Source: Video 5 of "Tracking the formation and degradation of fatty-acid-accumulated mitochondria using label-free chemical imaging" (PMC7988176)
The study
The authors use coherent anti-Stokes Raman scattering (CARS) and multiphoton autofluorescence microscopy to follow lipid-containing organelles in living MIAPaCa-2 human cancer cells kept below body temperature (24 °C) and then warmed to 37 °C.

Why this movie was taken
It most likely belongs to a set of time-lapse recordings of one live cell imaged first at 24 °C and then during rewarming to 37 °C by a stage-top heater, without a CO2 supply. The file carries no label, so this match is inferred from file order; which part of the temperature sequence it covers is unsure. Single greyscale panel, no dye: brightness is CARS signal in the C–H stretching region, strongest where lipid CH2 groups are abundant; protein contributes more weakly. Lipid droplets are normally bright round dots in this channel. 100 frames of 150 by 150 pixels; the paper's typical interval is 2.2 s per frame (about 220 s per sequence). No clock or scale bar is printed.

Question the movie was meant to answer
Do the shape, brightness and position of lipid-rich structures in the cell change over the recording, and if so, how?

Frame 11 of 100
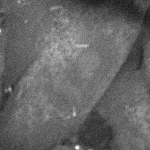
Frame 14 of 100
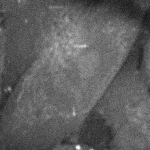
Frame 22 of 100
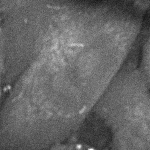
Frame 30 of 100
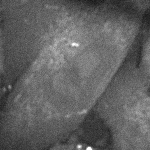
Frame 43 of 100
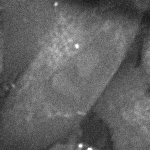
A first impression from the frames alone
Failed, reversible compactions come before the lasting one. Seen: this rod condenses to a dot with little or no tail around frames 12 to 15, is a rod again by 17 to 23, draws into a dense head around 46, spreads again by 49 to 51, and is a dot from 54 onward. Inference: two short excursions followed by a lasting change look like a two-state system near its threshold, with force or membrane tension restoring the rod until restoration fails. Tipping end-on explains the brief episodes equally well, so they may differ in kind from the final one.

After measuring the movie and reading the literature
Brief rod shortening also happens without rewarming
One lipid-rich rod in a warming cancer cell briefly shrank towards a dot before its lasting rounding, but rods in cells that were not being rewarmed also shrank and recovered, so the brief episode is not good evidence of failed attempts at the lasting change.

What the data cannot do comes first. There is no depth imaging, so tilt and true contraction cannot be separated, and there are too few rods to say whether brief shortenings become more frequent before the lasting one.

The rod is one of four lipid-rich mitochondria followed by the authors, marked by the yellow arrow in Fig 4. Matching frame 54 to 676.6 s places the whole movie after rewarming began. The first reader saw compactions at frames 12-15 and 46, then a lasting one at 54. The lasting one is clear: a 10.3 px rod becomes a 5.5 by 5.1 px dot in one frame. It stays compact to the end of the movie, and looks round for about 77 frames of the next, where automatic lengths were unreliable. The paper reports this change.

Of the two brief episodes, one survives. Around frames 10-16 the signal gathers in a bright lower end, and frame 15 is nearly round; by frame 17 the rod is back, turned by about 65 degrees. The brightest point moves no more than a pixel in 12 of 12 frames. Frame 46 is not brighter than an ordinary rod frame, its tail is visible, and it is short only at strict cut-offs.

The claim needs brief events to belong to the approach to the lasting change. The counts speak against that, though weakly. Before rounding, 1 of 3 rods measured in this movie had a clear event. At 24 C in the same cell, 1 of 2 rods did: the blue rod, frames 12-14, with a milder dip in the yellow rod. In Video 1, of cells after cold exposure, one rod picked by eye became a dot for about eleven frames and re-emerged turned by about 60 degrees. So shortening with recovery is seen without rewarming in 2 of 2 movies measured.

For the main rod I favour a swing about one end with partial tilt into depth, at about even odds. The fixed end and the turn are measured; the tilt is inferred. Against it, the blue rod at 24 C shortened and doubled in brightness without turning, and the Video 1 rod's summed signal rose about 1.4-fold. Real, reversible contraction is therefore a serious rival, but it too would not be specific to rewarming. Frames 15 and 54 match in size and peak, which fits the first reader's idea, yet an end-on rod would look the same.

Fig 4, Fig 1, the text and the supplement do not mention the brief events. Axial shortening of mitochondria and reversible pearling are known, so this is a small addition. A z-stack through one event would decide.

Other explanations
1) Real reversible contraction or end-swelling, not specific to rewarming: about 0.35. For: cold blue frames 12-14 and the teardrop form in main frames 8-14. Against: does not by itself explain the 65 deg swing about a fixed end.

2) Claimed two-state system near threshold, failing before the lasting change: about 0.05. For: frames 15 and 54 match in size and peak (5.5x5.0, 71; 5.5x5.1, 72). Against: only 1 of 2 claimed excursions survives, 2 of 3 rods showed none before rounding, and events occur without rewarming. The match does not discriminate, as an end-on rod would look alike.

3) Threshold, dim frames or overlap with the nuclear-rim arc: about 0.7 for frame 46, about 0.05 for frames 11-16.

4) Raster-scan distortion: about 0.02; it can shorten a moving object but should not brighten it.

5) Two organelles swapped at frame 15: about 0.03; the bright pixel is continuous.

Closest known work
Nearest opened: PMC7988176 (source). Same rods and the lasting rounding; the brief episodes are not reported.

PMC5762872 (opened, passages): uncoupled mitochondria shorten along their long axis into spheroids without fission. Same geometry as the lasting change; drug trigger, and the passages read do not describe recovery.

PMC13627768 (opened, passages; review): rapid, often reversible pearling tied to membrane tension; many beads on long tubules, not a single rod.

PMC12211560 (opened, passages): model of sphere-tubule transitions; no CARS or rewarming.

PMC8802553, PMC11235264, PMC5686174, PMC6798875: abstracts only (cold-induced fission or dispersion; Miro1 shape transition).

What is left as new: only that brief shortening and recovery of lipid-rich rods appears in these CARS movies, with and without rewarming, cause unknown.

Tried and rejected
- Gaussian fit: hit its width limit near the cell edge in many frames.
- Moment-based length: merges rod and arc, missed frame 15; replaced by the cut-off relative to peak.
- Automatic length of Video 6 dots: above 8 px in many frames because of background; images look round until about frame 77, then too dim to judge. This rests on my eye.
- Summed signal as a test of tilt against contraction: focus depth unknown, does not decide.
- Green rod, dim spot in frames 55-74 that later becomes a rod: too faint to count.
- 50% cut-off flags extra short but not bright frames, e.g. red 26-27, cold blue 69, main 46; not counted.

